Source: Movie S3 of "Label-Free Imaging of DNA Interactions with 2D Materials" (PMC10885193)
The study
The authors use interferometric scattering (iSCAT) microscopy to film single long double-stranded DNA molecules, without any dye, at the surface of hexagonal boron nitride (hBN), a transparent layered material exfoliated as flakes on coverslips. There are no cells; it is purified DNA in liquid.

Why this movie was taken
It compares 20 kbp DNA on pristine (unpatterned) hBN in two solutions. Left panel: deionised (DI) water. Right panel: 50 mM KCl. There is no fluorescent marker; contrast comes from interference between light scattered by the sample and light reflected at the liquid-solid interface. Signal can be brighter or darker than the grey background, as interference is constructive or destructive, and it depends on height above the surface. The paper's images have the static background removed with a temporal median filter; this file appears to be treated the same way. The printed clock runs from 0 to 539 ms over 50 frames, about 11 ms apart. Scale bar 5 µm in each panel. The paper does not explain the flat grey areas at the margins.

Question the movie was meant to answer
Does the salt concentration of the solution affect how DNA interacts with the hBN surface?

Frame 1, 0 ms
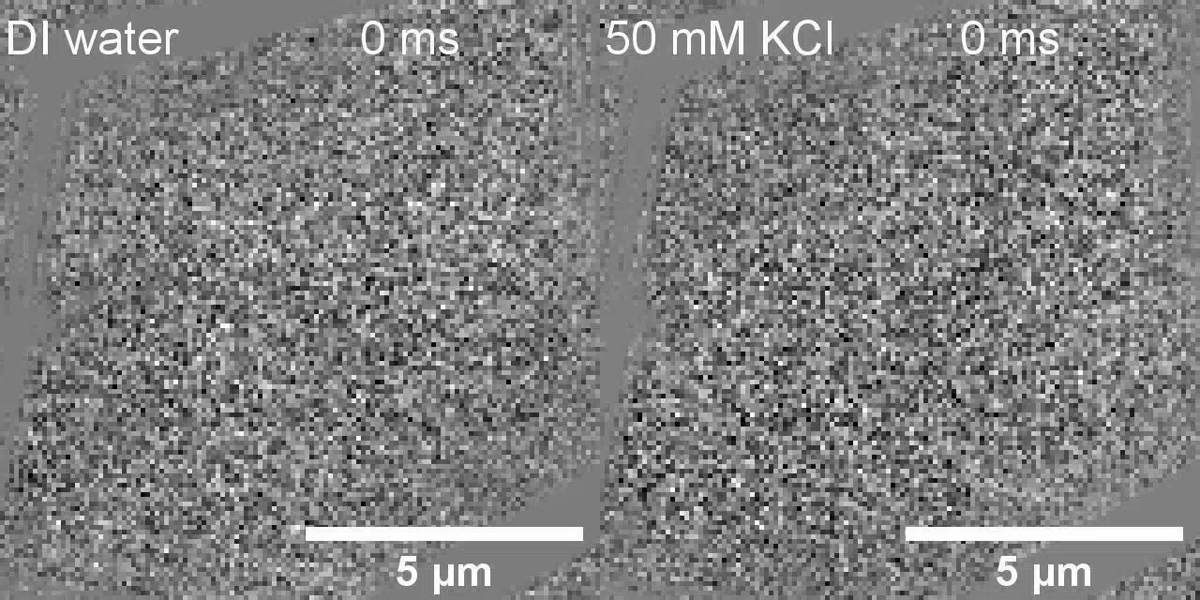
The system is purified 20 kbp double-stranded DNA in liquid over bare hBN, with no cells or enzymes, so only thermal motion and surface forces should act on it. Each molecule is about 6.8 µm long if fully stretched, but it bends over roughly 50 nm and in solution normally forms a fluctuating coil under a micrometre across. Its phosphate backbone is strongly negative, and hBN in water usually carries negative charge too. In DI water their repulsion probably reaches tens of nanometres or more and also stiffens the chain; in 50 mM KCl, ions screen it to about 1.4 nm, so DNA could come close enough for short-range attraction to hold it. The comparison tests whether salt changes how often DNA arrives, how long it stays and how freely it moves there.

At 0 ms neither solution shows a molecule I can identify: both surfaces give pixel-scale speckle, with no compact spot or extended strand standing out. A faint pale arc near the lower right flake margin in KCl is too weak to assign to DNA. This does not prove the surface is empty, because DNA far above it would scatter out of focus, and DNA immobile through most of the recording would be subtracted with the static background.

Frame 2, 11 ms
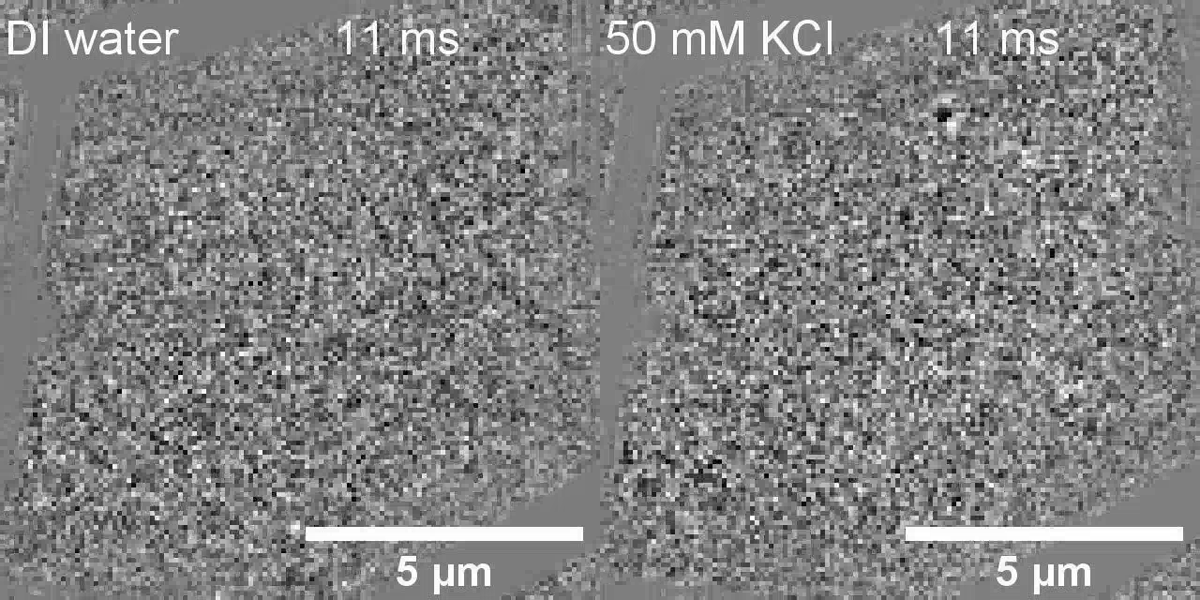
In KCl, a DNA molecule may have just come within reach of the hBN. A compact dark spot with bright pixels beside it, roughly half a micrometre across in all, now stands out near the upper flake margin, where only speckle was visible 11 ms earlier. That size would suit a coil, or part of one, blurred by diffraction, rather than a stretched 6.8 µm strand. A free 20 kbp coil should diffuse only about 0.1–0.2 µm along any axis in 11 ms, so it was probably already close above the surface. A height change of that order can shift the interference enough to reveal it. Screening by salt could permit such an approach, but a single frame cannot distinguish binding from a passing encounter, or DNA from another small scatterer.

In DI water no comparable spot appears, which fits repulsion holding DNA away, though 11 ms is too short to compare arrival rates. The faint arc in KCl has not persisted clearly, so it remains unassigned.

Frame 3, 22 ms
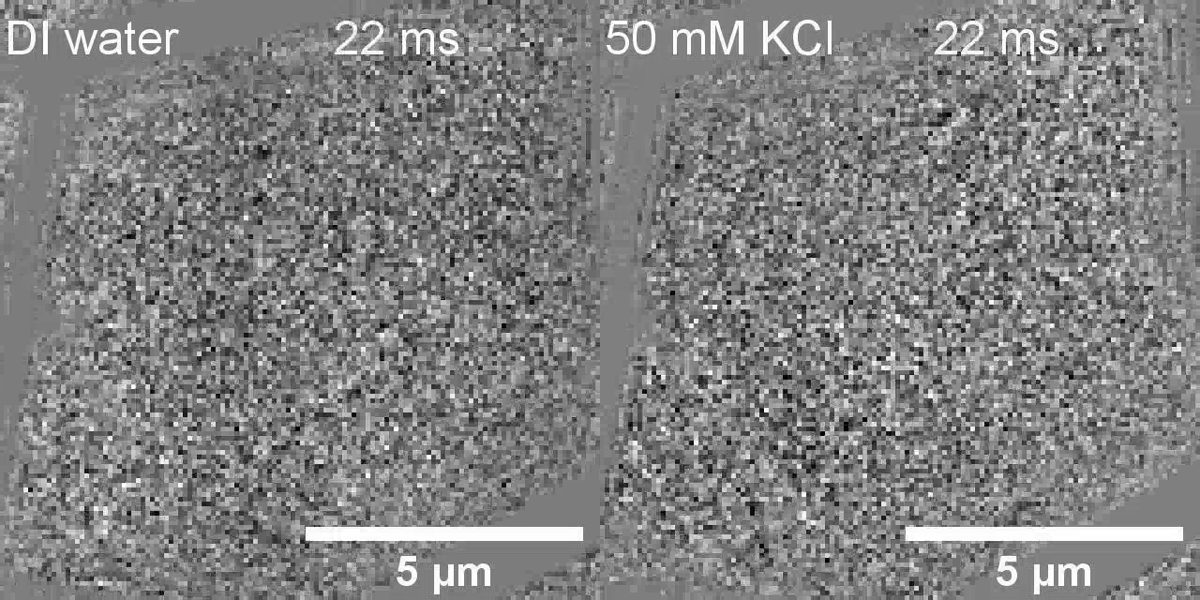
In KCl, the candidate DNA molecule probably remains near the hBN, but its hold on the surface is still unproven. Weaker dark contrast persists within a few tenths of a micrometre of where the spot appeared, and its bright flank has largely faded into speckle. Two successive frames at nearly the same site make random noise a less likely explanation, though the signal is now marginal. Staying put does not demonstrate adsorption, because a free coil would also move only 0.1–0.2 µm sideways in this time. The fading could come from the coil shifting in height, which changes the interference phase, or from segments rearranging or starting to leave.

In DI water, a dark dot about a quarter of a micrometre wide appears in the upper part of the flake. It is barely above speckle and present only now, so I would not call it DNA. No salt effect can be judged yet.

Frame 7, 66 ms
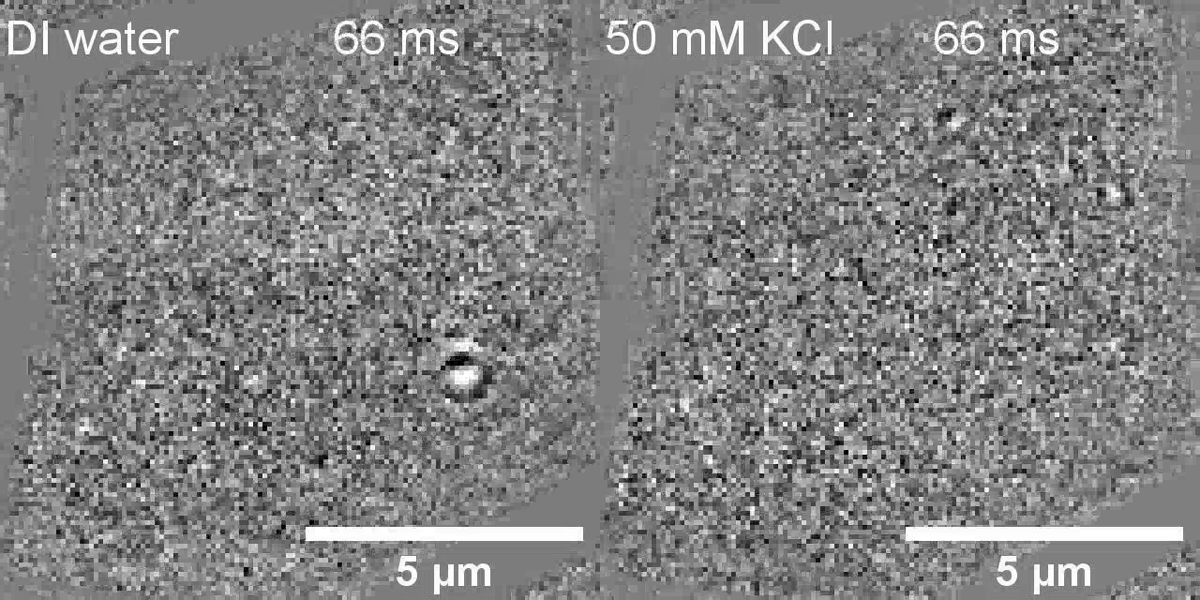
In DI water, a scatterer, probably a DNA coil, has come close enough to the hBN to interfere strongly. A bright core with dark and bright fringes, under a micrometre across, stands out toward the lower right flake margin. Only marginal pale patches lay within about 0.3 µm of it over the previous 22 ms, so the final step was abrupt, perhaps a small height change. Repulsion therefore does not exclude every approach, and my earlier reading of empty DI frames as fitting it was premature. The contrast far exceeds that in KCl, so an aggregate or contaminant remains possible.

In KCl, the first candidate recurs at the same site, alternating dark and bright and fading at 55 ms. A second, a weak bright-dark pair near the right margin, has held its place and its order of bright and dark nearly throughout, and on looking back it was already there at 0 ms, so it did not arrive during the recording. Both could be tethered or slowed DNA, but a pair that keeps its form suits an imperfectly subtracted surface feature at least as well.

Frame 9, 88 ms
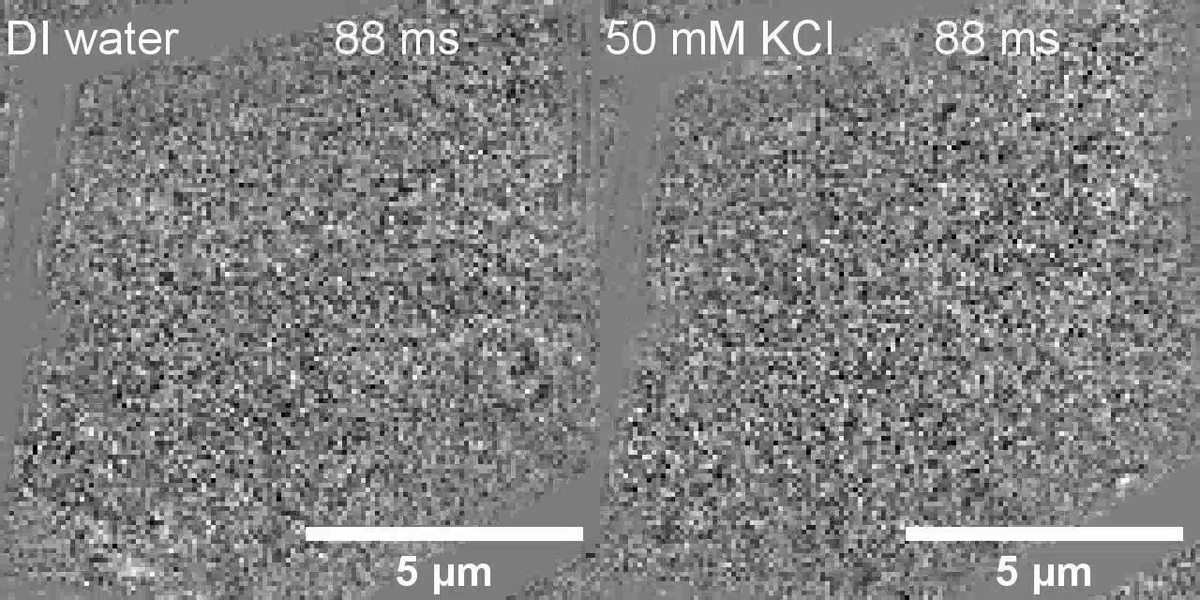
In DI water, the scatterer near the hBN quickly loses its strong contrast, which more probably reports a change of height or chain shape than loss of the molecule. At 77 ms its bright core has moved about 0.3 µm, and a separate dark lobe lies about 0.7 µm from the core. By 88 ms only a faint dark ring remains nearby, barely above speckle. A flexible coil could give the two-part pattern if parts of the chain spread to different heights and so interfered with opposite sign, which makes a rigid contaminant less likely. Two scatterers passing together could look the same. Whether attraction acts on it stays open: in other work, short single-stranded DNA adsorbed on hBN keeps diffusing along it [PMC12177950], so movement alone does not exclude binding.

In KCl, the upper candidate weakens but keeps its place and its order of bright and dark to 88 ms, and the one near the right margin dims at 77 ms and returns at 88 ms, so both stay compatible with tethering. A small bright spot at the lower right flake margin stays within about 0.1 µm from 77 to 88 ms. It could be newly held DNA, but it lies close to the earlier faint arc, so an edge defect is equally plausible.

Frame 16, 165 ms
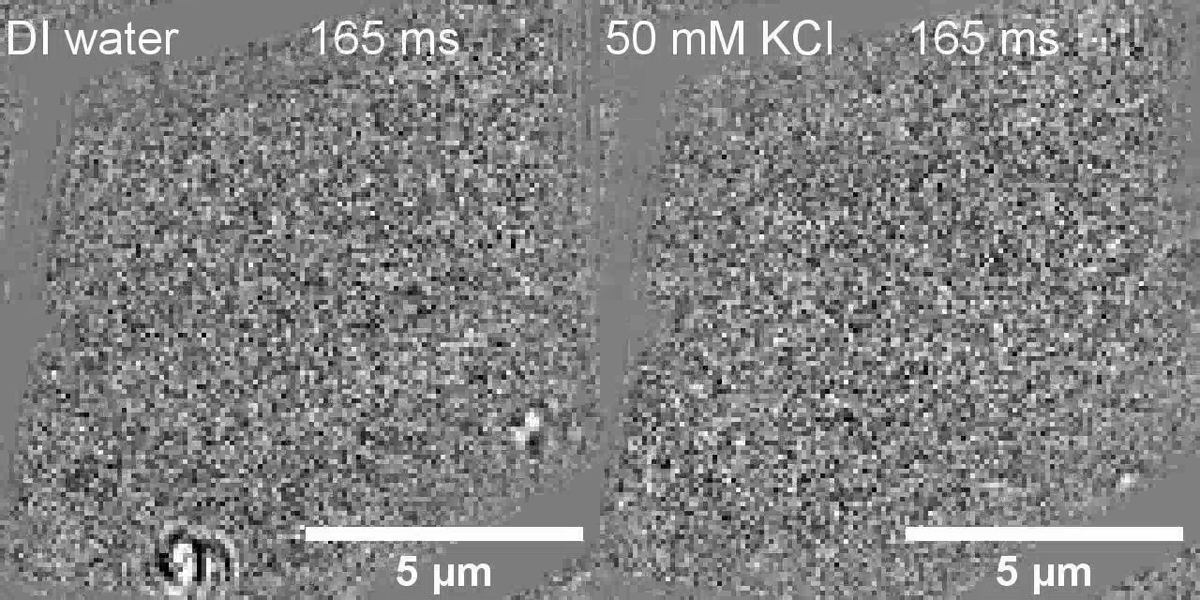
In DI water, two scatterers now move along the hBN without being pinned to it. The first regains strong contrast at 99–110 ms as a dark core with a bright rim, becomes an elongated bright core at 121 ms, fades for two frames, and is bright again by 154 ms, about 1.5 µm from its 110 ms place. The sign flips fit height changes of roughly 100 nm. A second, with several fringes, emerges at the lower flake margin from about 121–132 ms and moves a few tenths of a micrometre the opposite way, so bulk flow is unlikely to carry both. If tracked correctly, the first steps 0.3–0.7 µm per 11 ms, faster than expected for a free 20 kbp coil. Its displacement keeps accumulating over several frames, so a shifting interference pattern cannot explain all of it; a smaller or compacted object might. Hovering and weak binding that permits sliding would look alike.

In KCl, the spot at the lower right margin stays within about 0.1 µm from 77 to 165 ms, consistent with salt-permitted adsorption, though a poorly subtracted edge defect remains equally plausible. The upper site shows only a weak pair at 132–143 ms, with bright and dark exchanged since 88 ms.

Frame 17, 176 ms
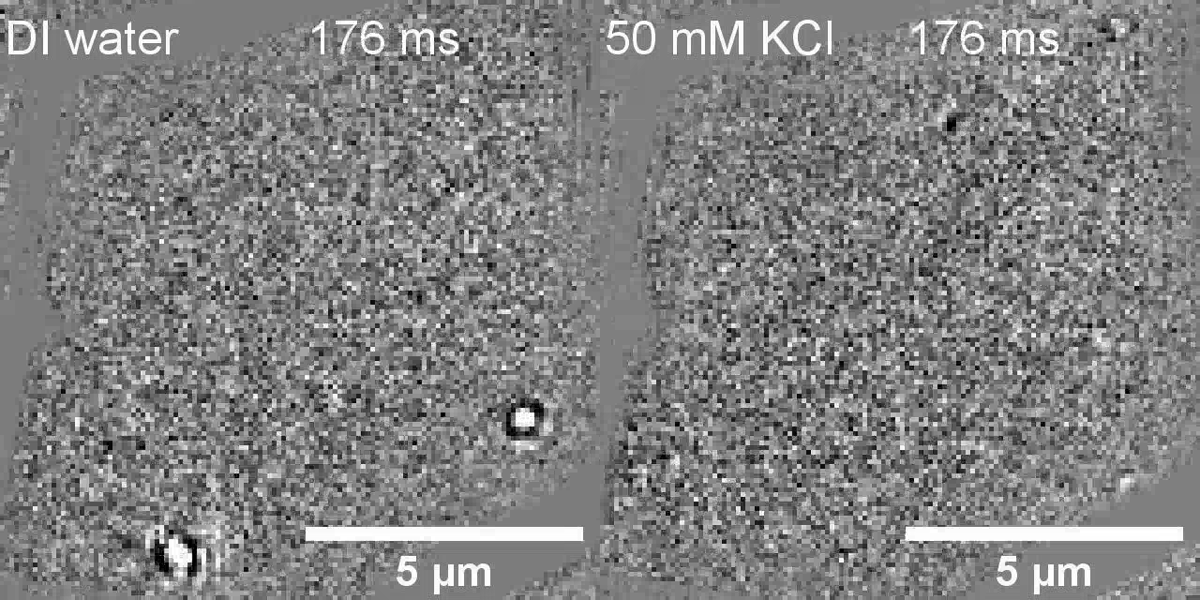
In DI water, both scatterers are probably coming to similar heights just above the hBN, where light from most of each object interferes with the same sign. The one near the lower right margin changes from an irregular bright-and-dark patch to a round bright core with a dark ring. The one at the lower margin exchanges its wide, lopsided fringes for a compact bright core. Such patterns suit coils smaller than the diffraction blur, though a dense particle would look much the same. They move only about 0.2 µm each, near the range of a free 20 kbp coil. This removes the need for unusually fast motion over this step, but one short step does not show capture by the surface.

In KCl, the first candidate recurs near the upper margin as a dark spot with a bright partner toward that margin. At 11 ms the order was the opposite, dark toward the margin and bright inward. A flexible chain held at one place could reverse in this way as its segments change height; an unchanging defect should not. The lower right spot keeps its place, so held DNA and an edge defect both remain possible there.

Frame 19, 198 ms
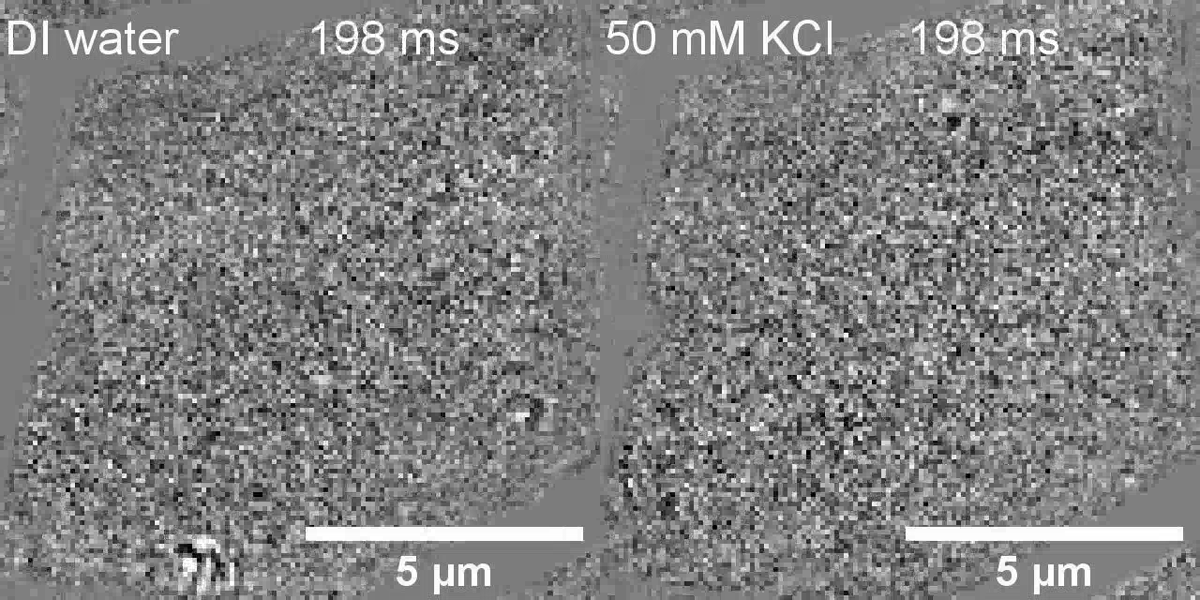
In DI water, both scatterers quickly lose the matched, bright-core state they shared at 176 ms, so whatever height or chain shape produced it was not stable. The one near the lower right margin splits into adjoining dark and bright lobes at 187 ms, then nearly fades into speckle by 198 ms, all within about 0.3 µm. It is probably changing height or spreading its segments, and its earlier return after fading warns against calling this departure. The one at the lower margin shifts about 0.5 µm and its core turns dark by 187 ms. It then nearly stays put while turning into lopsided bright-and-dark fringes. That single step again exceeds free-coil diffusion, though a changing interference pattern could exaggerate it. Neither is pinned, but weak binding that allows sliding is not excluded.

In KCl, the upper candidate weakens at 187 ms and recovers at 198 ms as a bright-dark pair, the dark part within about 0.1 µm of its 176 ms place. Such recurrence strengthens the case for tethered, fluctuating DNA. The lower right spot is undiminished at 187 ms and weaker, but still present in place, at 198 ms, so it behaves as a held object or edge feature rather than a passing one.

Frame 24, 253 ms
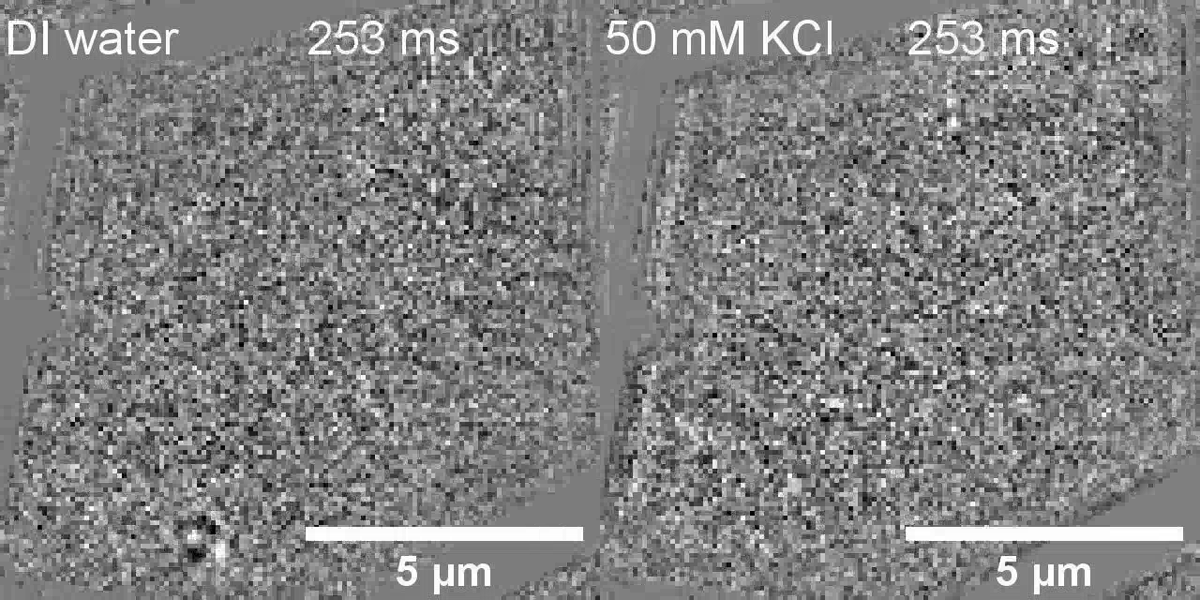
In DI water, the scatterer at the lower margin stays close to the hBN but is still mobile. Concentric rings at 209 ms give way to paired bright lobes, then to a bright core flanked by dark, and by 253 ms to a weak, broken ring. After 209 ms it drifts about 0.6 µm inward in steps of 0.2–0.3 µm, close to free-coil diffusion, so extra-fast motion is not needed here. Height changes, with or without chain rearrangement, could produce these patterns. The other scatterer stays undetected from 209 ms, making departure from the visible zone more likely.

In KCl, the upper candidate probably is anchored: it sharpens into a bright-dark pair at 209 ms, turns dark at 220 ms, vanishes, and returns bright at 253 ms within about 0.1 µm. A free coil would typically wander roughly 0.4 µm per axis over the 77 ms since 176 ms. Tethered DNA with fluctuating segments fits, but so does a fixed defect. Flake-edge lines brightening from 220 ms suggest slight drift, yet they persist while the spot vanishes, so drift alone explains it poorly.

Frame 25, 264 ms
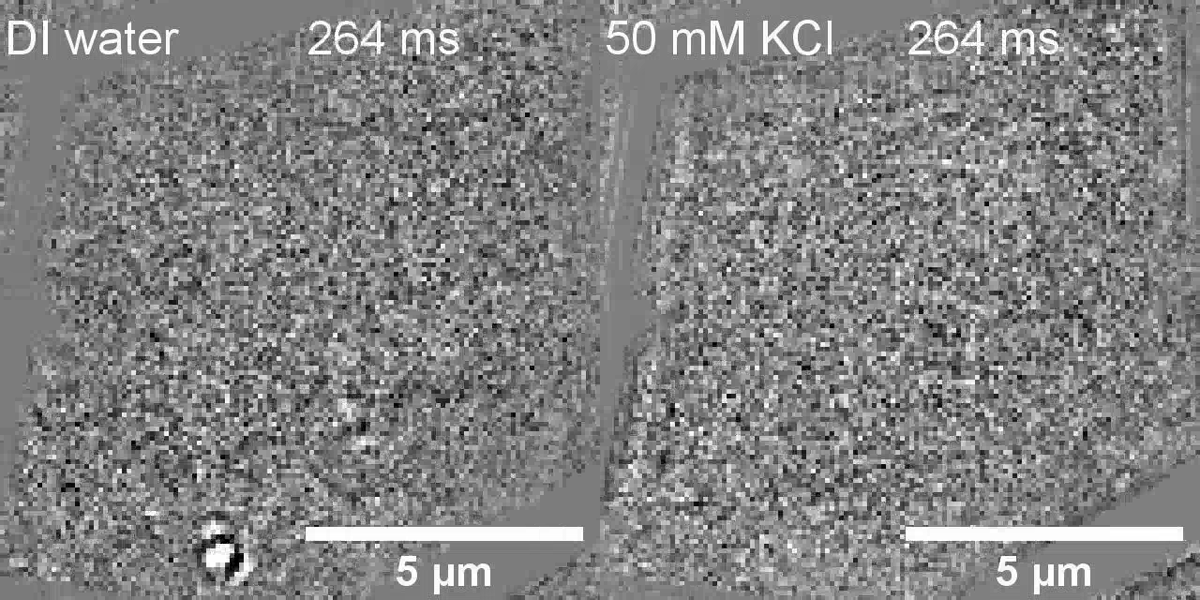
In DI water, the scatterer at the lower margin keeps moving along the hBN, and a second one appears farther inward. In one 11 ms step the first one's weak, broken ring becomes a strong bright core with a dark crescent and a pale outer rim. The object probably gained no material in that time. More likely its height changed, or its segments drew to similar heights, so that their scattered light added instead of partly cancelling. Its centre shifts about 0.35 µm, partly back toward the margin. This reversal of its earlier inward drift suits random motion better than flow, although the step is slightly long for a free coil and the changed pattern may exaggerate it. The newcomer shows two pale patches with dark between them, about 0.6 µm in all. It may be the coil that faded near the lower right margin or another molecule.

In KCl, the upper candidate again sinks into speckle. Given its earlier recurrences, this does not show detachment, and a fluctuating tether or a flickering defect both remain possible.

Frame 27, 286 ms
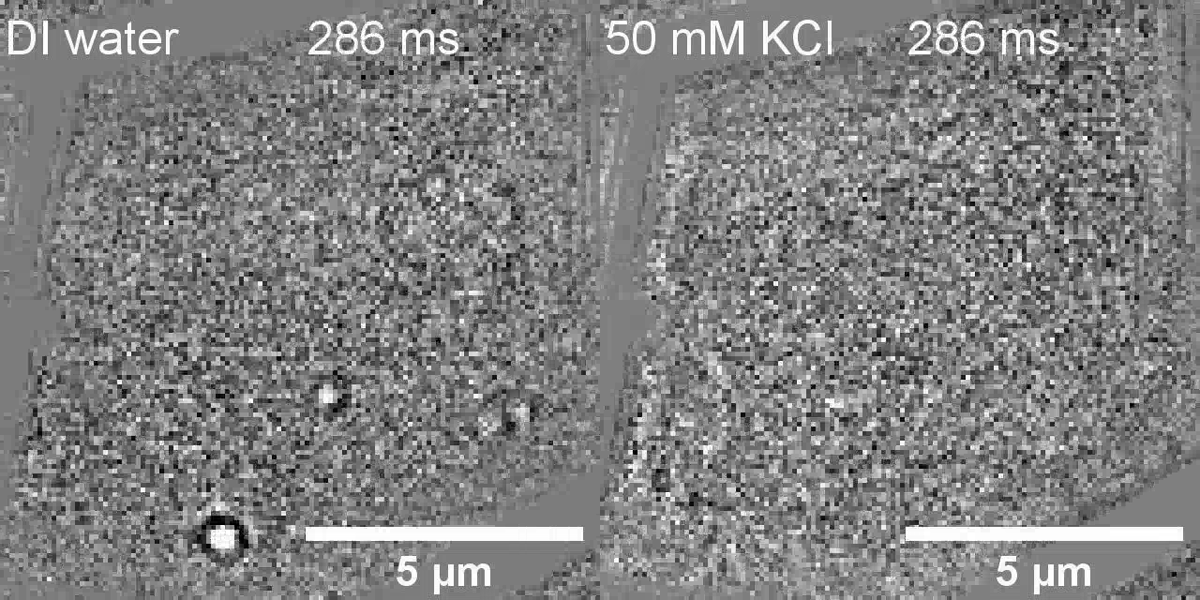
In DI water, at least three scatterers, probably DNA coils, now lie close enough to the hBN to interfere, and none is pinned in place. The one at the lower margin breaks into paired lobes at 275 ms, then regains a round bright core with a dark ring by 286 ms, ending about 0.35 µm farther inward. Its height or chain arrangement is probably still fluctuating. Farther inward, the scatterer seen at 264 ms drops into speckle at 275 ms, and a compact bright spot with a dark crescent stands about 0.45 µm away at 286 ms, a distance a free coil could cover in 22 ms, so it is probably the same one. A third, near the lower right margin, turns from a pale spot into a bright-dark pair almost in place. Either of these two could be the first scatterer returning.

In KCl, the upper candidate stays near or below detection and only the flake edge brightens. Salt may leave less DNA moving near the surface, but DNA held motionless would be subtracted, so this emptiness cannot distinguish adsorption from absence.

